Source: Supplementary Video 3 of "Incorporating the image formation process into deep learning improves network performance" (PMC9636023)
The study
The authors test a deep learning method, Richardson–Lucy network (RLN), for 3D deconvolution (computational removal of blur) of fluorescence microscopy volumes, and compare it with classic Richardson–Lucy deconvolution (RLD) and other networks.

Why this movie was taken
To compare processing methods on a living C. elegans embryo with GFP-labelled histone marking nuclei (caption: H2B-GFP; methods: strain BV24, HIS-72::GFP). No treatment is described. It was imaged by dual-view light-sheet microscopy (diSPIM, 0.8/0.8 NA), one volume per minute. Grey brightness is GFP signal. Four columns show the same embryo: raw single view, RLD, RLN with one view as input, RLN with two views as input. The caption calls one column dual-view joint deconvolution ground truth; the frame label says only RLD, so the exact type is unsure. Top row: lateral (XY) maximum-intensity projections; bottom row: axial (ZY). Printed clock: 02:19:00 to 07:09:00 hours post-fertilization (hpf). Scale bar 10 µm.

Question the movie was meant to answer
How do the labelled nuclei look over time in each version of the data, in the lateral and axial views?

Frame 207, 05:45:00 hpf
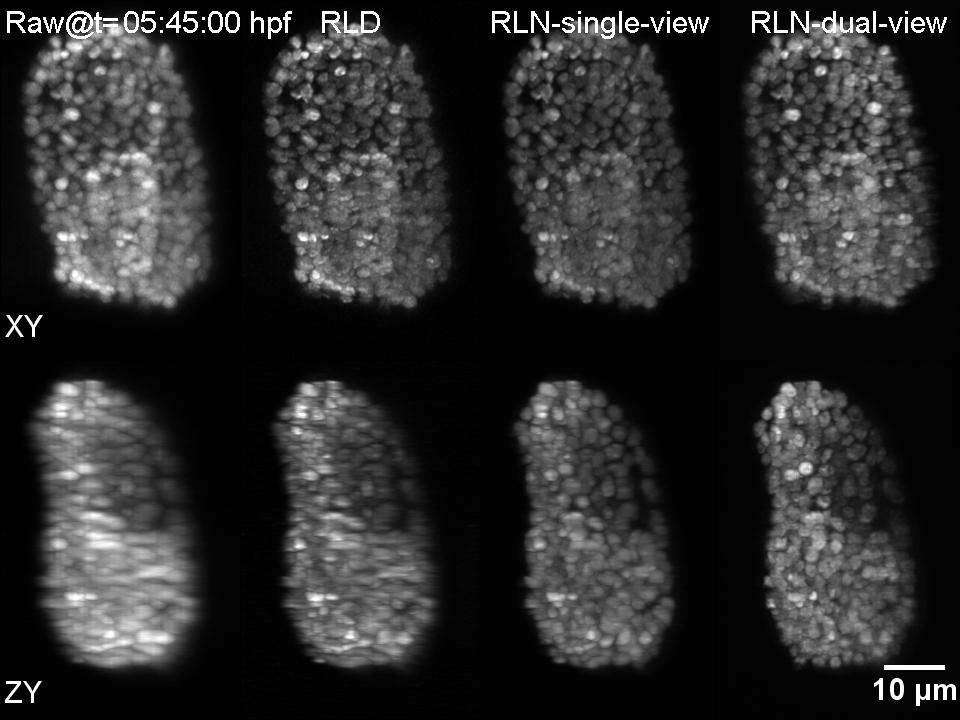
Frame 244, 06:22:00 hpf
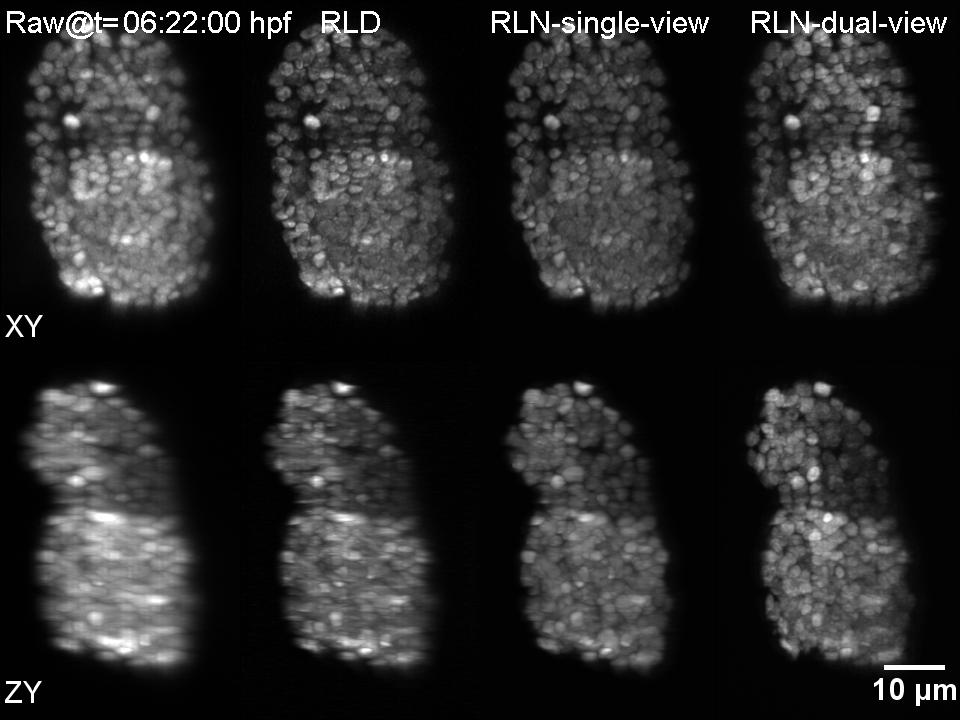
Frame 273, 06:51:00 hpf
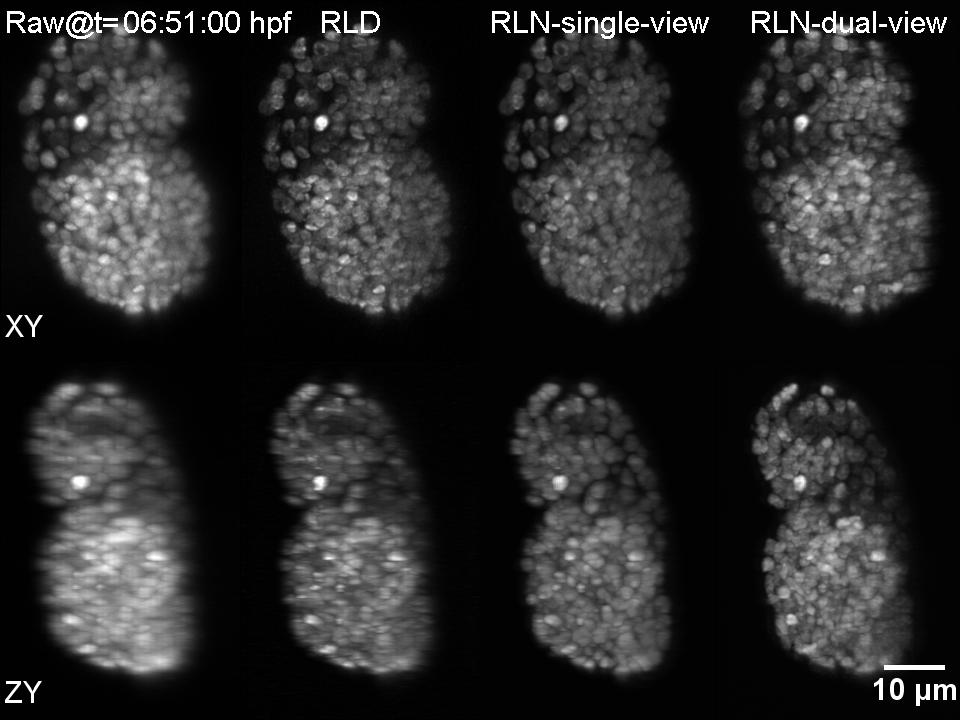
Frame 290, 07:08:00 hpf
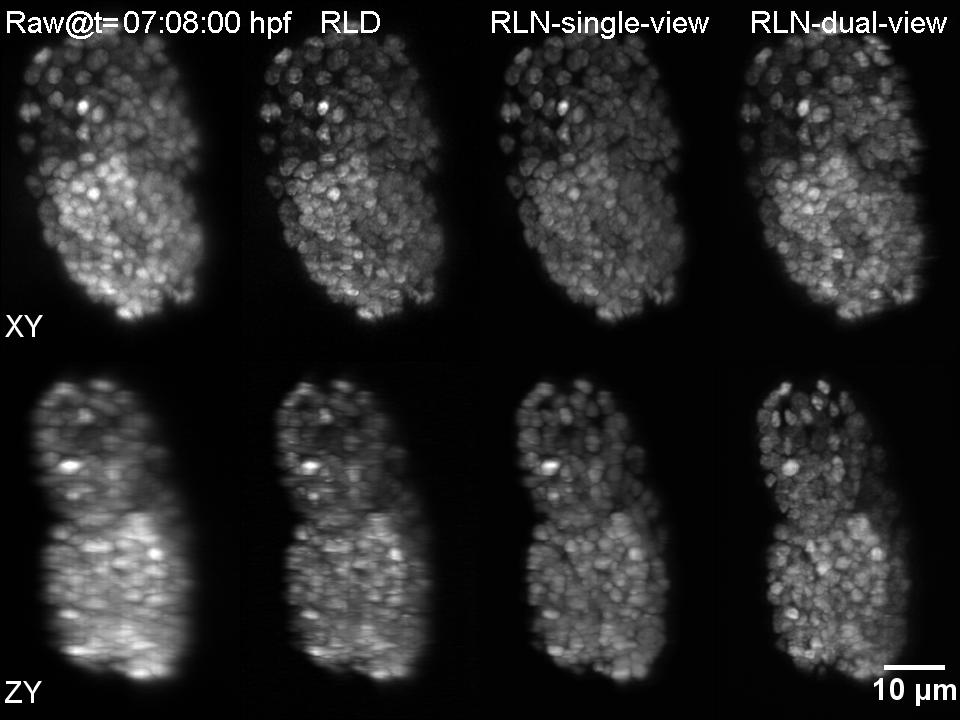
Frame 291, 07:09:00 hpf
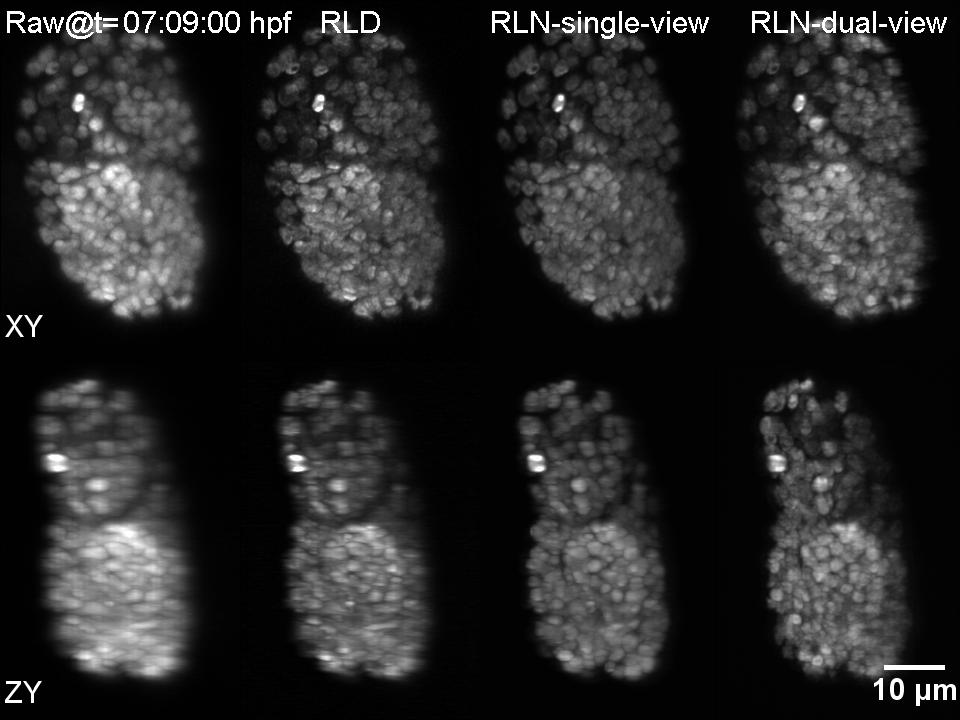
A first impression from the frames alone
A nucleus suddenly condenses, becomes two-lobed and fails to separate. A tail-half nucleus brightens more than twofold between 6:46 and 6:48, is usually two-lobed with about 2 µm spacing from about 6:53, and a matching object persists at 7:09. Ordinary anaphase would separate within minutes. Inference: a fragmenting apoptotic nucleus is plausible, but it outlasts the 10-16 minutes of the earlier presumed corpses and does not fade. Alternatives are a stalled division, two condensed sister nuclei kept in contact, or one of the earlier bright bilateral nuclei changing state. A dimmer round neighbour appears from 6:59.

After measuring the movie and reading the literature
A bright worm nucleus reappears, not newly condenses
In one worm embryo, a nucleus that seems to condense suddenly near the body fold had already been bright for about two hours, dimmed for about ten minutes and then came back about as bright as before with two bright ends, most likely because the turning embryo hid it for a while.

What could not be tested comes first. The movie gives projections, one raw view and no death marker, so neither shading nor death can be tested directly. The case is one nucleus in one embryo.

The bright two-lobed object is real: it is in the raw data and every processed column, in both projections. In the dual-view column its lobes lie 1.6 µm apart in 13 of 13 frames from 275 to 287; they blur at 288-290 and are clear again at 291.

The 'sudden condensation' looks mainly like a return to view. Followed backwards, the object runs smoothly into a nucleus already among the brightest there. It belongs to a left-right pair that tracks to a midline division: one bar at frames 152-153, two sisters 4.1 µm apart at 154, later about 15 µm apart. Between frames 256 and 268 the left one fades. Its integrated signal falls 76% in the raw view but 36% in the dual-view result, then returns to about its earlier level (dual-view 29.3k, 18.8k, 27.1k). Raw is clipped in both bright periods and the other columns are network outputs, so this is not strict photometry.

Such rises are rare and here they cluster. Of 505 nuclear tracks in frames 200-291, four brighten 1.8-fold or more in raw within four minutes; three are this nucleus and two neighbours within about 6 µm, all in frames 266-277. The likely sister also fades and returns, and is probably the 'dimmer round neighbour'. Signal on the objective side of the nucleus is higher while it is dim. These results fit a change of view as the embryo bends. The movie ends at 429 min with a positional jump, near published first contractions at about 430 min.

Several measurements go the other way. The tissue ring around the nucleus stays nearly flat, which argues against a broad shadow. The neighbours brighten some minutes later, and the other local peaks followed did not rise. The nucleus narrows (dual-view area 3.9 to 2.9 µm²), its RLN-single peak exceeds earlier values, and although a two-ended bar shows earlier in RLD in 5 of 16 frames, the dual view shows none of 16. So a real shape change or modest compaction is possible.

Division is unlikely, since these sisters' own birth gave 4.1 µm separation within a minute or two. Death is possible: corpses can last 30-70 min, at least in an engulfment mutant. But total signal does not rise above its earlier level.

The source paper uses this movie only to compare deconvolution and does not mention this nucleus. The second raw view would settle it.

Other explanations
APOPTOTIC FRAGMENTATION, about 15%.
For: bright, narrower, unequal steady lobes for at least 20 min; RLN-dual lobes absent before (0 of 16 frames) and present after (13 of 13); corpses last mostly 30-70 min (mean 63) in a weak engulfment mutant, so duration is no argument against death.
Against: total signal not above frames 245-255; two neighbours brighten too. No death marker: untested.

STALLED DIVISION OR SISTERS KEPT IN CONTACT, about 4%.
For: two lobes.
Against: no plate stage seen; total signal unchanged; the one measured control, this pair's own birth, goes from a bar at 152-153 to 4.1 µm apart at 154 (1 of 1), against a steady 1.6 µm.

TWO UNRELATED NUCLEI OVERLAPPING, about 3%.
For: projections only.
Against: one object in both XY and ZY in all columns.

AN EARLIER BRIGHT BILATERAL NUCLEUS CHANGING STATE (the reader's last option): the identity part is supported (1 of 1 track). A real change of shape or compaction is possible and not excluded; it overlaps with my reading.

NETWORK OR DECONVOLUTION ARTEFACT, under 2%: visible in raw.

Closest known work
PMC9636023 (source, opened): nearest. Same embryo; states that a second view restores what scattering hides in one view. Left over: only that this one nucleus shows it, which is not a new biological result.
PMC9448323 (opened): first muscle contraction at about 430 min post-fertilization. Same: the movie ends at 429 min with a positional jump at frame 291. Differs: no nuclear brightness.
PMC4764590 (opened): movement hampers imaging and tracking after twitching starts; no account of this nucleus.
PMC2751444 (opened): corpse durations in engulfment mutants by DIC; differs in marker and genotype.
PMC1484599 and PMC8482033 (search hits on HIS-72 reporters, a check, not opened).

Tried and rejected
- Global display change or duplicates: none.
- Shape in RLD and RLN-single: segmentation splits the lobes and clipping distorts them (lobes scored in only 6 and 5 of 13 frames 275-287), so RLN-dual was used for size.
- Box phase correlation as a roll measure: near-zero shifts except the frame 291 jump; it does not demonstrate the roll, which was judged by eye from ZY.
- First base-rate search: 0 events in 346 tracks, but it missed the target, so it does not count; redone with a better linker.
- Automatic dip-and-return search: 0 of 89 long tracks, but the target's own track broke at 263 and 270, so it does not count.
- Light-path sums to the left and right in XY do not follow the dip.
- Neighbour values: first back-tracks merged at their early ends; corrected values are 55 to 175 and 75 to 147 in raw, frames 272-276.
- Count of long-lived bright tracks: several last 23 frames or more, but they mix edge and crowded peaks.
- Guessed windows for other division controls held no clean separation.
- Cell identity not assigned: no lineage trace.

